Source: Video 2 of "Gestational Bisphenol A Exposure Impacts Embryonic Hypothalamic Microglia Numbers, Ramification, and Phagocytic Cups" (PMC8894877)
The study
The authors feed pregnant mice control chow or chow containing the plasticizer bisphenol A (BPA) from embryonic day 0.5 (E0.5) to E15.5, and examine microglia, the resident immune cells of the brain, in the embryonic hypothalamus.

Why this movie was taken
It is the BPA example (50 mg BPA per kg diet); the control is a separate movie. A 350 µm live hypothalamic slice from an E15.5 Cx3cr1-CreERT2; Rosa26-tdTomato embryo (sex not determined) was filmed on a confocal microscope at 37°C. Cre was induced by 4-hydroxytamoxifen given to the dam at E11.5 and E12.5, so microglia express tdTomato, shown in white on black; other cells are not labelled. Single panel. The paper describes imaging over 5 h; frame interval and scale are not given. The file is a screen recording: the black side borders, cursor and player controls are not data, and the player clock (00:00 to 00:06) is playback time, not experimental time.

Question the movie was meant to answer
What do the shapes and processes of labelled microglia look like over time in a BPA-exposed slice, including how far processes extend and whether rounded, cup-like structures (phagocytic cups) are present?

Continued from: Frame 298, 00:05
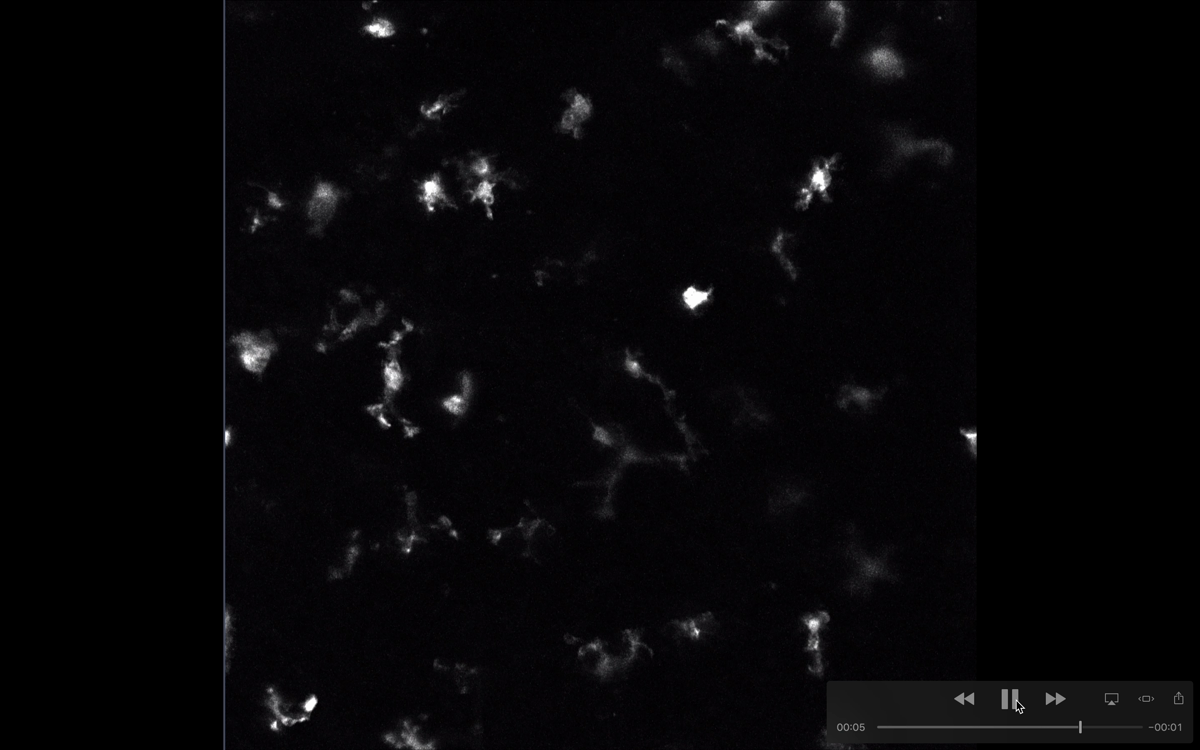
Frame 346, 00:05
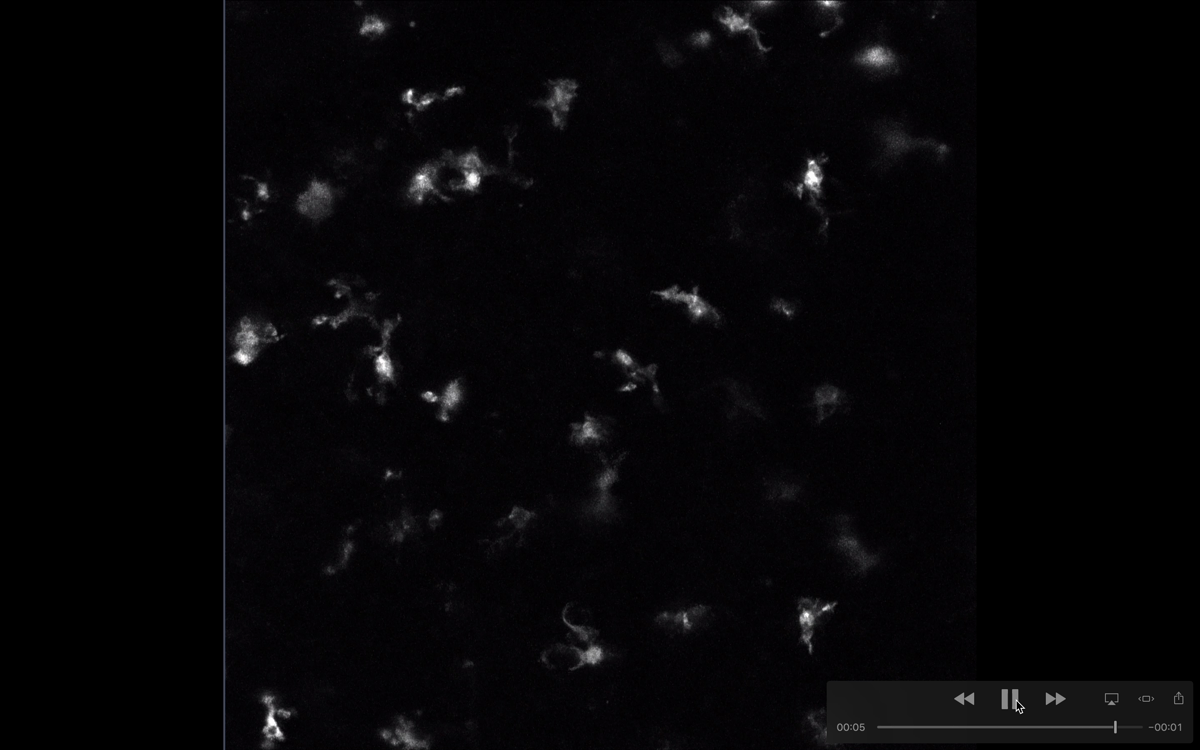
The microglia give up the long mid-slice reach and redirect it elsewhere. The beaded cell's long arm loses its meeting with the neighbour early, then shortens unevenly into a small fork, so the meeting was a brief contact or overlap. The formerly broad-forked cell below withdraws its side arm and draws away from the spiky cell above it, becoming a hazy column again, as expected if the two had only been apposed.

The bright angular cell spreads, becomes lumpy and stretches into a tapered body, probably as actin assembly shifts to one pole. At upper left, the former paired-strand cell and its right-hand neighbour come to border a shared dark gap, while the neighbour gradually extends a fine, branching process outward. This could be shared wrapping, or simply overlap.

Near the lower edge, the horned crescent collapses, sprouts upright arms, then ends with one curled hook and one wide, thin-walled loop, much as it did around 00:04. The loop is a new candidate cup, but its cargo is unlabelled and its persistence untested.

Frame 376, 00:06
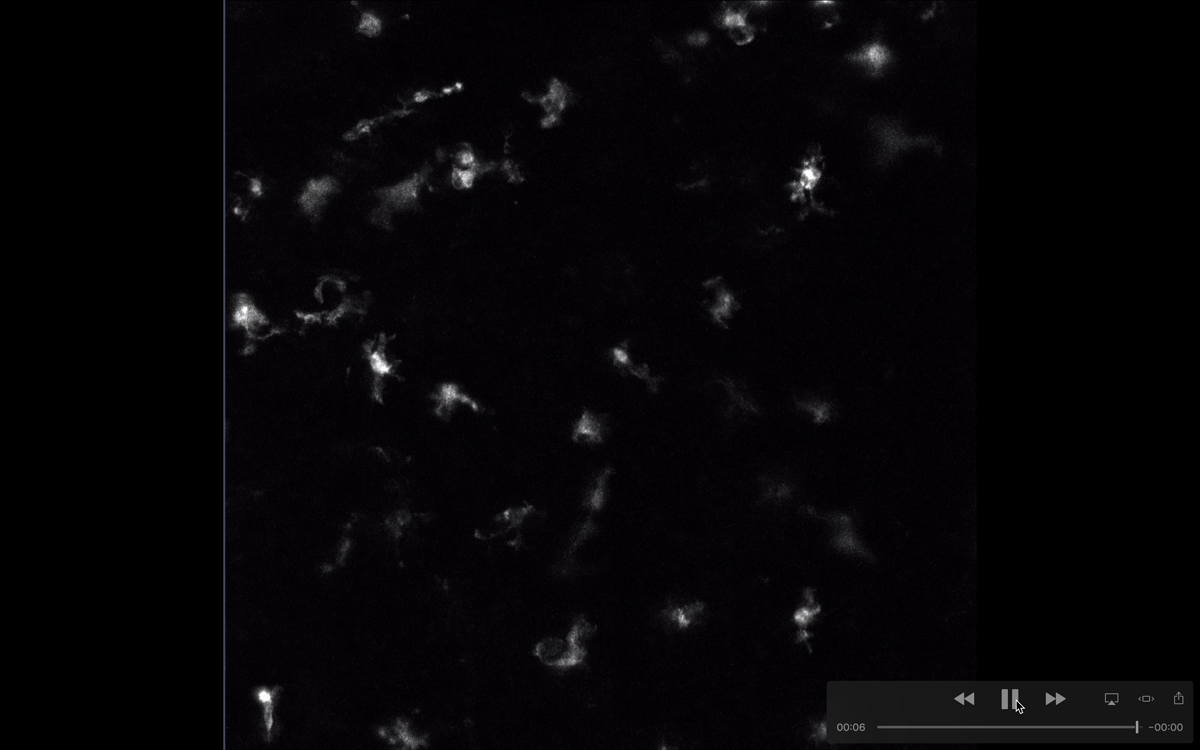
The microglia end the movie still surveying, extending arms and curling tips while most bodies hold position once drift is discounted. At upper left, the small cell that once carried the stalked ring steadily extends a long, thin process from one end, probably by sustained actin assembly. Below it, the paired neighbours stop bordering their shared gap as the left one dims and spreads away, perhaps leaving focus; overlap now seems likelier than shared wrapping. The right one keeps two lobes with small dark pockets, possible phagosomes or vacuoles.

Farther down, a bright cell drops a thin process, quickly withdraws it, and loses its bridge to a lacy neighbour. That neighbour curls an arm into a wide hook, while the far-left cell reaches toward its other arm.

Near the lower edge, the hook and wide loop tighten into two stacked rings, collapse into a ragged mass, and then a rounded cup re-forms there. Its centre is dim rather than black, so a thin wall, cytoplasm or out-of-focus signal probably covers it. Another ring closes on the top-right cell's descending arm. Repeated looping fits phagocytic attempts or exploration, but no completed engulfment is demonstrated, and BPA's effect still requires the control.

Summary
Microglia survey developing brain by extending and retracting processes, probably through local actin turnover and contraction, and they can wrap targets in phagocytic cups. In this BPA-exposed slice the cells reshaped throughout. The whole slice drifted by about one sixth of the field; once that is removed, most bodies held position. Times are from the playback clock; if the file spans the 5 h described, one second is roughly 50 minutes and successive images are about five minutes apart.

At 00:00 compact, elongated and sparsely branched cells coexisted. Through 00:01 they traded spikes and forks for single arms, then reversed, and one hazy cell moved about three compact-cell widths away from a neighbour it had touched. A tiny ring on the paired-strand cell outlasted the strand that carried it and persisted from 00:00 to at least 00:02. A ring on a thin stalk formed as 00:02 began and by 00:03 had opened into a branched process. The branched top-right cell condensed around 00:02, drove out a long process at 00:03 and soon withdrew it. At 00:04 a mid-slice cell opened a round chamber into a crescent that flattened. From 00:05 to 00:06 long reach appeared again in a few cells, and from 00:03 to the end a cell near the lower edge repeatedly made hooks, loops and cups.

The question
The movie answers the question partly. It shows clearly that processes are dynamic and reach varies: many cells are compact with short protrusions, as at 00:02 and 00:04, while some extend long, thin arms, as at 00:00 and 00:06. Reach is usually temporary, but without a scale it cannot be given in micrometres. The signal also falls steadily, probably by bleaching, so fine late processes may be missed. Rounded, cup-like structures are present, including the stalked ring at 00:02, the chamber and crescent at 00:04 and the lower-edge loops and cup from 00:04 to 00:06. Most reopened or collapsed, so exploration, folding or failed capture remain possible. The paired-strand cell's ring is the best candidate for a lasting phagosome or vacuole. Cargo is unlabelled, and no completed engulfment is demonstrated.

In the control movie cells also reshape, but they look rounder, with shorter processes: in-focus outlines fill more of their convex hull (median about 0.89, against 0.77 here). Several control bodies hold round dark pockets for many images, so cup- or vacuole-like structures are not unique to BPA. This is one slice each. Hypothalamic microglia at E15.5 are rounder beside the ventricle than farther out (PMC7201702), so position alone could explain the difference, and BPA's effect cannot be read from it.

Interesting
The paired-strand cell at left sends out fine strands that descend nearly straight and parallel, almost at right angles to its upper process (00:01, 00:02). They may follow radial glia or a vessel; embryonic microglia contact radial fibres elsewhere in the nervous system (PMC10213237). The geometry is clear; the guide is a guess. Imaging with a radial-glial or vessel label would test it.

The lower-edge cell makes successive hooks, loops and cups between 00:03 and 00:06. It may be retrying one target, or curling may be its normal way of exploring. I am fairly sure of the repetition, unsure of its purpose. Labelling dying cells and phagosomes, with an actin reporter and z-stacks, would separate capture from empty loops.

One cell switches modes. It reaches the beaded cell, lets go, moves away between 00:01 and 00:02, condenses at 00:03, then changes its axis twice around 00:04 while staying in place. Bouts of translocation may separate bouts of local search. I am moderately confident, because it is out of focus while moving. Three-dimensional tracking with an actin reporter, then Rac or myosin inhibition, would test it.

